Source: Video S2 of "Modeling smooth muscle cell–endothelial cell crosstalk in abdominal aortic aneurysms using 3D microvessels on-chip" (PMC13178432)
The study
The authors mix endothelial cells derived from healthy human induced pluripotent stem cells with primary human aortic smooth muscle cells, from control donors or from abdominal aortic aneurysm (AAA) patients, in a fibrin hydrogel in a microfluidic chip, where they self-organise into vessel networks over 7 days.

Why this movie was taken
It belongs to the live dextran permeability assay on day 7. Vessels are labelled with the lectin UEA-I (cyan), which marks endothelial cells; 70 kDa FITC–dextran (green), a fluorescent tracer, was added to the device inlets. Smooth muscle cells are not labelled. Single panel, confocal. The printed clock (HH:MM) runs from 00:00 to 00:50 over 11 frames, so about 5 min apart if evenly spaced (the methods say 10 min). The scale bar is probably 100 µm, as in the matching figure. The file has no caption; from file order it is probably the AAA co-culture rather than the control, but this is unsure.

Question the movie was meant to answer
How is the dextran signal distributed between the vessels and the surrounding gel, and does this change over time?

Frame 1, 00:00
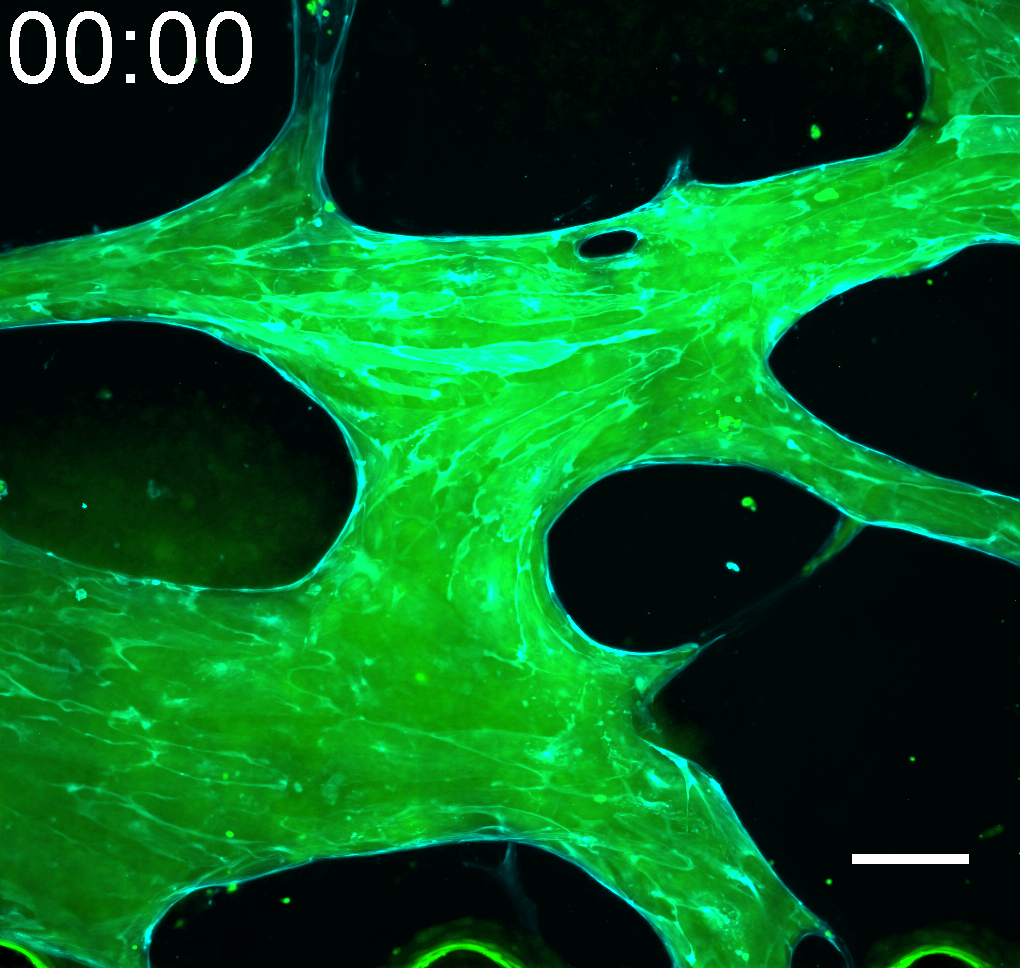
This is a human microvessel network built by endothelial cells that organised themselves in fibrin over seven days. They form a lining around wide, branching lumens, and the UEA-I lectin, which binds fucose-bearing glycans on their surface, traces vessel edges and many long cell outlines lying roughly along the vessel axes. The smooth muscle cells are unlabelled, so their position and wall coverage cannot be judged here; in vivo they sit outside the endothelium and help stabilise it. A healthy endothelium lets 70 kDa dextran, roughly albumin-sized, cross only slowly, mostly between cells or in vesicles. The assay asks how fast the tracer reaches the gel, and so how tight the barrier is.

At clock zero the tracer already fills the main channels, so these lumens are open and connected to an inlet. Most gel islands are black right up to the lectin-lined wall, so little dextran has crossed there, although the display cuts off very weak signal. The clear exception is the gel island above the wide lower vessel, where a haze is strongest beside that vessel and fades over roughly 150 µm. Early leakage could make such a gradient, as could out-of-focus light from tracer at another depth. A smaller haze lies beside a tapering wall projection. The narrow upper branch carries less tracer. The thin strand between vessels holds it only at its base on the right-hand branch, as a dead-end or closed sprout would.

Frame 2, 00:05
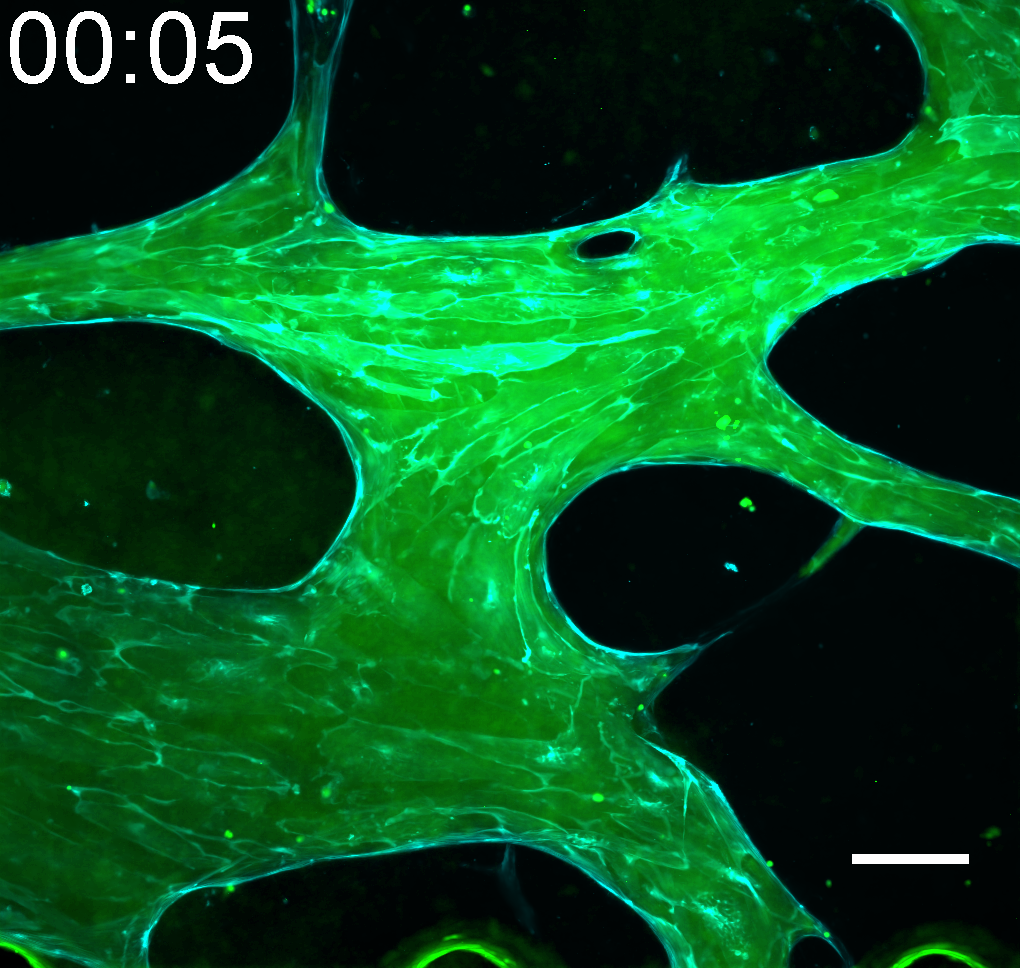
The lumens lose dextran quickly while most of the gel stays dark. The wide lower vessel loses over 40% of its signal and the junction feeding it about 30%; the upper channel seems to lose less, but parts of it are too bright for the display to show a fall. The gel just outside most walls does not brighten to match, so leakage into it is unlikely to explain the loss alone. Mixing or slow flow between lumen and inlets is more likely. Some particles in the lower lumen have changed position, which fits moving fluid, while others have not moved and are probably stuck to the lining. Bleaching alone should be less patchy.

In the gel island above the lower vessel, the haze spreads out: it roughly halves next to that vessel while the far side rises from almost nothing. Out-of-focus lumen light would fade on both sides, so some dextran has probably entered this gel and is spreading through it, with out-of-focus light adding to the bright near edge. The patch beside the tapering projection has dimmed by half.

The lectin-lined outer walls keep roughly their course, but the sheet is not still: at the bend beside the small enclosed island, a lectin-bright link between two cell borders disappears, probably because the endothelial cells there are rearranging their edges or shifting in focus.

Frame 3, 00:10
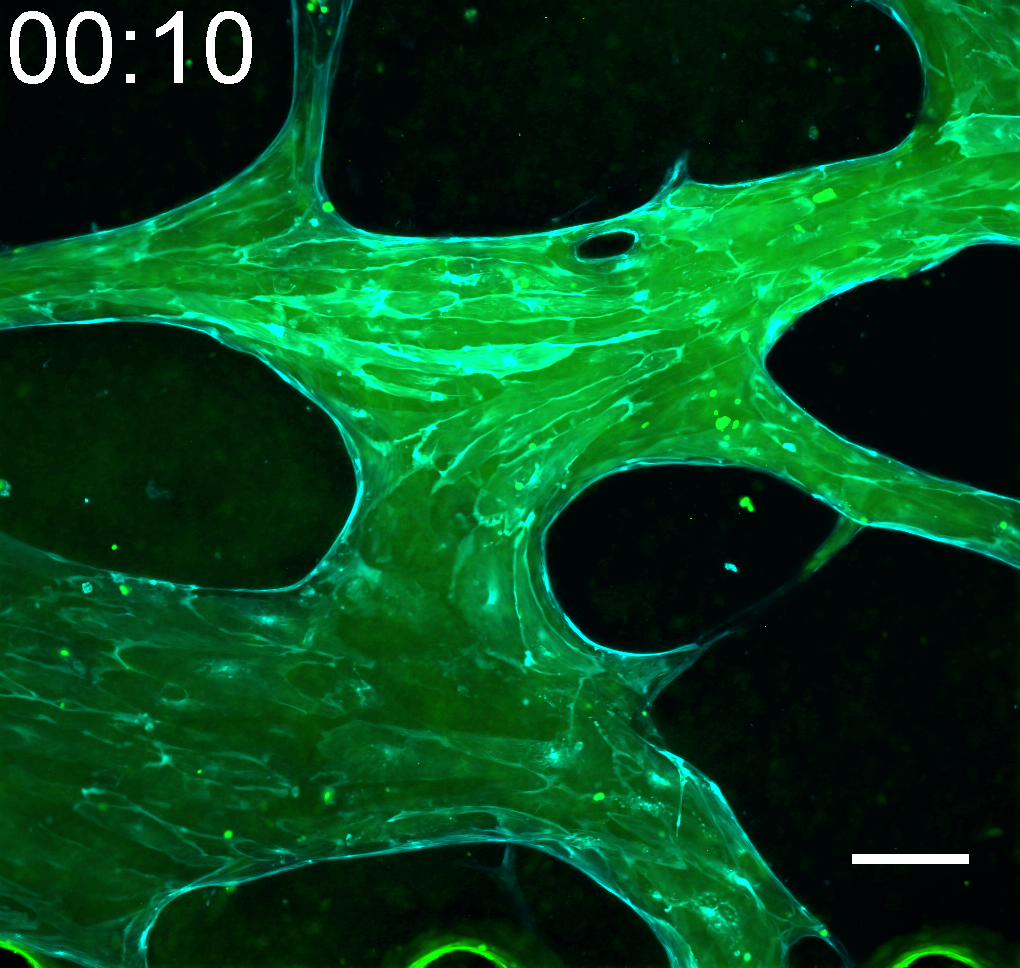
The lumens keep losing tracer and dextran now begins to show in more of the gel. The loss clearly includes the upper channel and the central junction, and the wide lower vessel, which stays the weakest, is down to less than half of its starting signal. A faint mottled haze appears in the gel below the lower vessel and, more weakly, in the large upper island, while the islands farther to the right stay almost black. Dextran thus reaches the gel unevenly, first on the side where the lumens dimmed first. Leakage from that vessel or entry from a nearby device edge could both give this order. The gain is far too small to match the lumen loss, so dilution or transport along the connected lumens probably still dominates. Bleaching could add to such a widespread decline, but the stuck particles remain bright, although saturation might hide some loss there.

The particle cluster at the right-hand branch point stands out more because the tracer around it has faded; its core and main satellites were already in the same places, so it has probably stuck to the lining. The endothelial outlines emerge for the same reason. At the bend beside the enclosed island, one cell's lobed end draws in and its edge becomes bright and ruffled, a sign of active edge movement, with no plume of dextran there.

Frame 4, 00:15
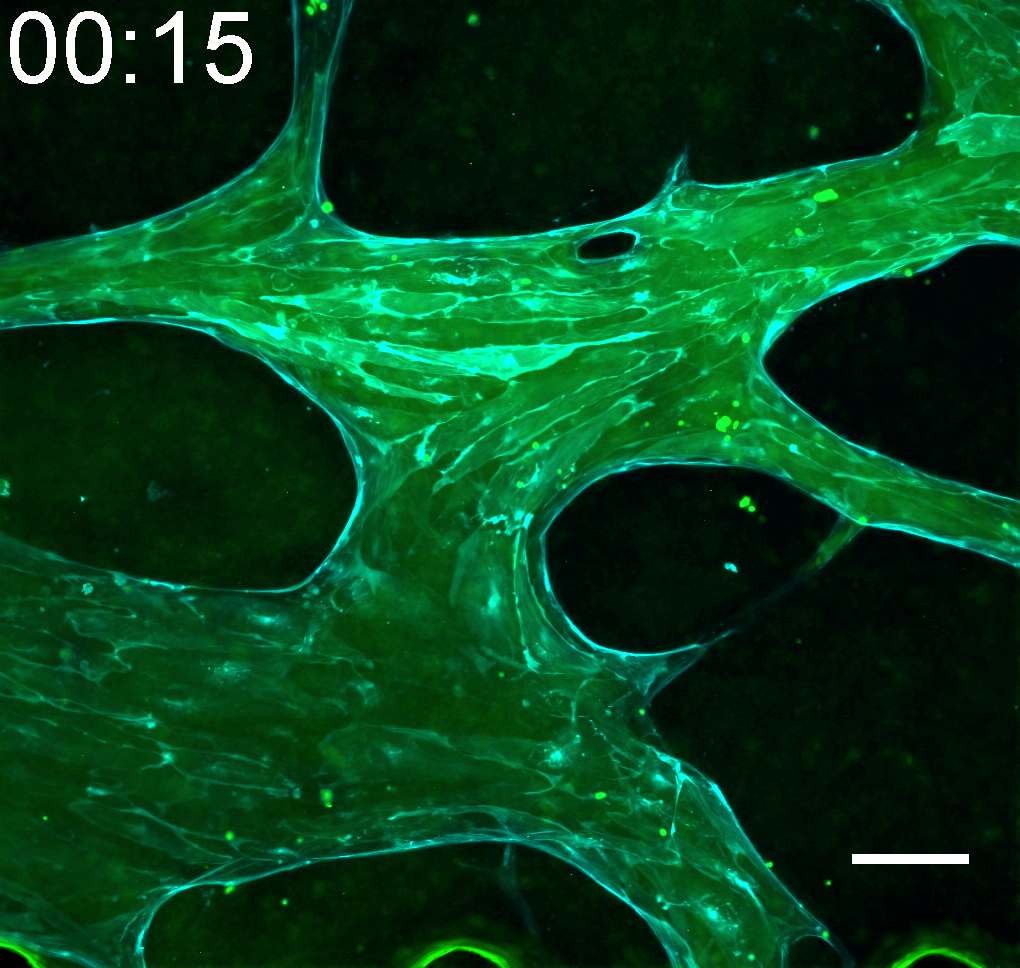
The dextran haze now spreads through most of the gel while the lumens keep losing tracer. The lumen drop is strongest in the upper channel and central junction, while the already dim lower vessel changes less, so concentrations along the connected lumens are evening out, as expected from continued mixing or washout. The gel rises in the upper, lower and enclosed islands to very roughly a tenth of the lower vessel's starting signal; only the island to the right stays near black. There is no plume from any wall, which fits spread-out leakage or tracer entering from elsewhere better than one tear. Because the lumen concentration is also falling, the gradient driving dextran outward weakens even as the gel fills.

With less dextran masking them, individual endothelial cells stand out: some elongated cells are evenly bright beside darker neighbours, probably reflecting different amounts of UEA-I-binding glycans. The sheet is being remodelled slowly: the wall at the lower corner of the left gel island moves about 2 µm into the lumen, and the ruffled cell end at the bend draws together. The particle cluster at the right-hand branch point stays put, so it has probably stuck to the lining.

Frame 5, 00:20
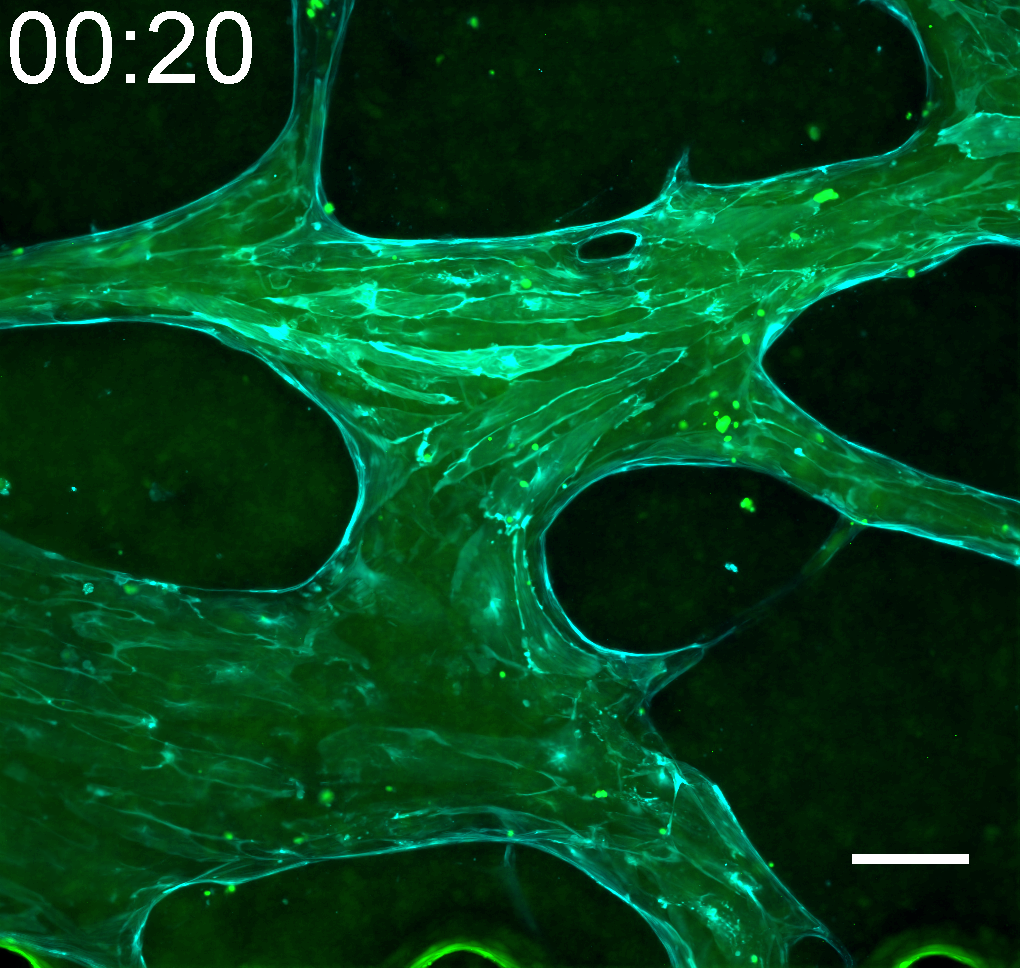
Dextran is now reaching all the gel islands, including the one to the right that had stayed black, while the lumens divide into two behaviours. The upper channel and right-hand branch dim again, but the wide lower vessel has stopped dimming. The gel rises by about as much as in the last interval, to roughly a tenth to a sixth of the lower vessel's starting signal. Out-of-focus lumen light should have weakened as the lumens dimmed, so it explains this rise poorly. Seepage through many junctions or by vesicles is plausible, as is tracer entering the gel from the device's edges. The lack of a bright band along the walls does not decide it, because 70 kDa dextran probably diffuses on the order of 100 µm through fibrin in five minutes, enough to blur such a band.

The lining keeps reshaping: the lower corner of the left gel island pushes about 3 µm farther into the lumen, so the central junction is narrowing, and a long, lectin-poor, spindle-shaped cell in the upper channel advances its rounded tip by a few micrometres. No tracer jet marks either place. The large particle at the right-hand branch and most of its neighbours stay put, supporting attachment there.

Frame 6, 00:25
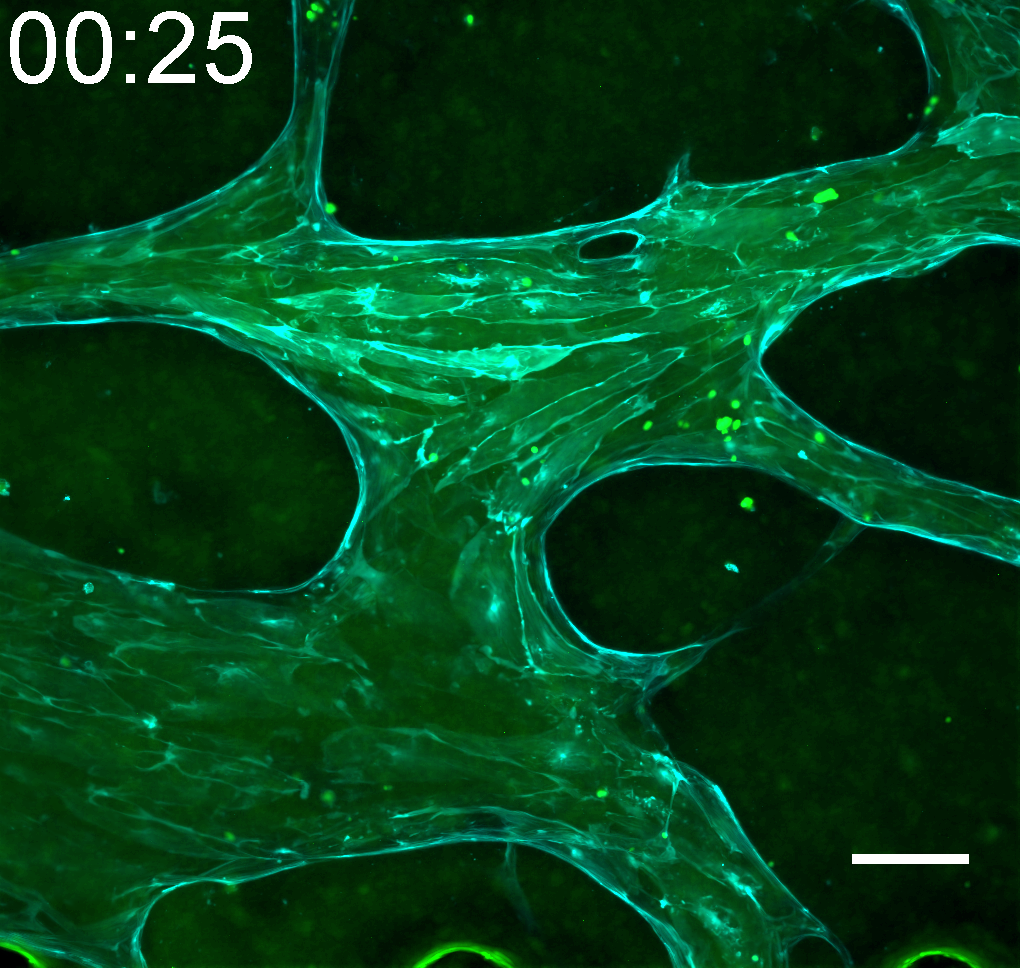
The dextran contrast across the endothelium keeps shrinking, now about equally from both sides: the upper channel and right-hand branch lose tracer while every gel island gains it, most strongly the enclosed island and those to its right. The lower vessel holds steady, so a still-falling lumen concentration is no longer general. The even haze, without a plume, fits spread-out seepage or tracer entering from elsewhere in the device better than a local tear.

The base of the thin strand loses its concentrated dextran while its lectin signal persists. It had stayed bright while the neighbouring branch faded to about half, so it is probably a narrow, dead-end side sprout that exchanges its fluid slowly with the branch, though a focus shift could contribute.

Several particles in the branch seem to appear at new places, but others return to spots where they were seen before, so much of this is probably stuck material moving in and out of focus and says little about flow. The lower corner of the left gel island advances a further 2–3 µm into the junction, and the tip of the lectin-poor spindle cell slides on, so the lining goes on creeping and rearranging.

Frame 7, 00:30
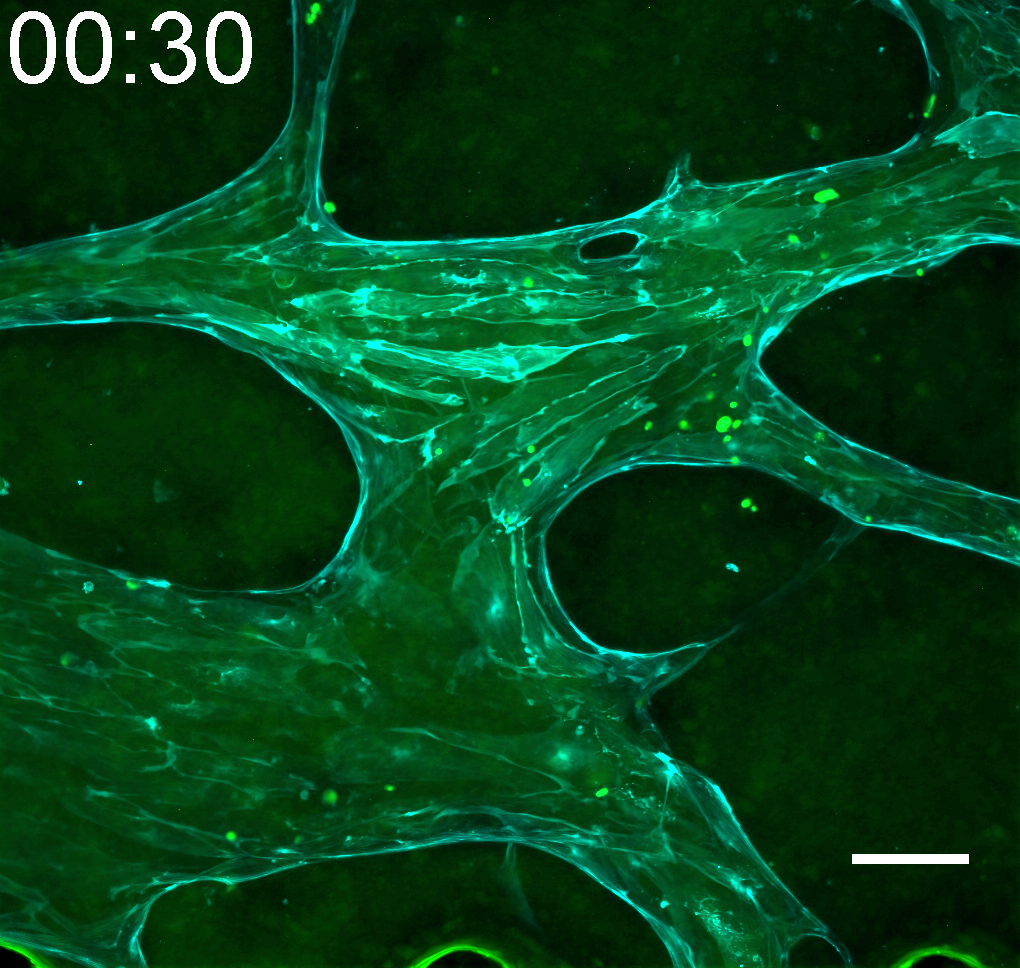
The gel is now gaining dextran faster than the vessels are losing it. The upper channel and right-hand branch dim only a little and the lower vessel is steady, but the haze rises in every gel island, to about a fifth of the lower vessel's starting signal. The barrier is therefore not in a quiet phase: tracer goes on accumulating outside the lumens although the difference across the wall has become small. No plume marks an entry point, so diffuse crossing or supply from other depths or the device edges remain open.

The endothelium moves too. Some cells near the bend beside the enclosed island change outline, the lower corner of the left gel island creeps a further micrometre or two into the lumen, and a lectin-bright body in the right-hand branch slides about 7 µm along the vessel, away from the junction. It may be a cell's tail or a fragment carried by a moving cell. A bright lectin patch in the upper channel begins to show a dark centre.

The large particles in the upper channel and at the branch stay put, supporting attachment. The bright clump in the enclosed island shows its two bodies, one large and one small, as it has before, so it is a pair lodged in the gel, perhaps debris or a dextran-laden cell.

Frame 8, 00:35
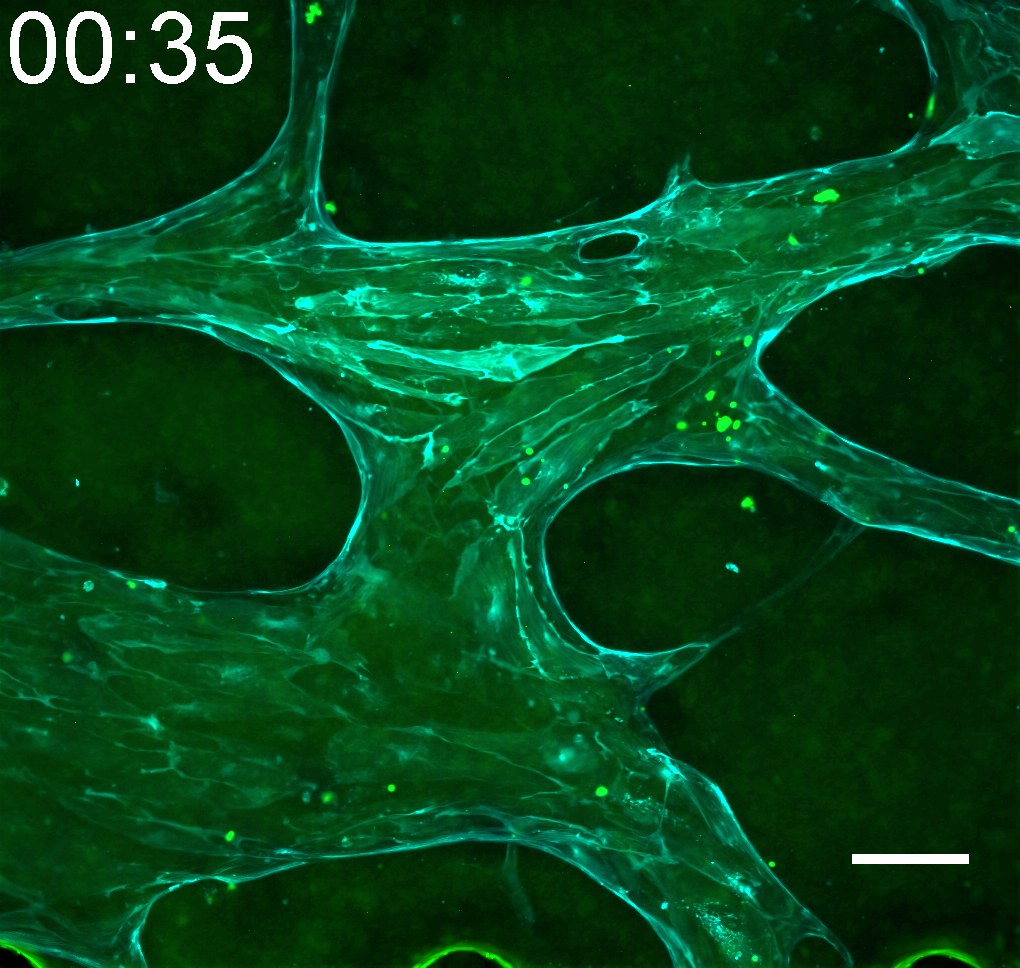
The lumens have almost stopped losing dextran, but the gel has not stopped gaining it. Average vessel signal is level, while the haze rises again in every island, to about a quarter of the lower vessel's starting signal. The small gel post enclosed by lectin-lined wall in the upper channel fills along with them; it looks dark only beside the brighter lectin around it, so it gives no evidence of a tight lining. With lumen signal level and gel signal rising, tracer must be arriving from lumen outside this view, from another depth or from the device edges; redistribution within this plane alone would dim the vessels.

The endothelial cells go on moving. Near the bend beside the enclosed island, a dark slot within one cell's lectin signal closes. The tip of the lectin-poor spindle cell in the upper channel advances and rounds into a small oval, and the lectin-bright body in the right-hand branch slides about 10 µm farther along the vessel. The lower corner of the left gel island creeps on into the lumen. These look like migration and edge remodelling within the sheet, though focus could contribute to the fine outlines; none of these places leaks tracer visibly.

The branch cluster keeps its core and neighbours in place, so it is no guide to flow. The clump in the island keeps its position.

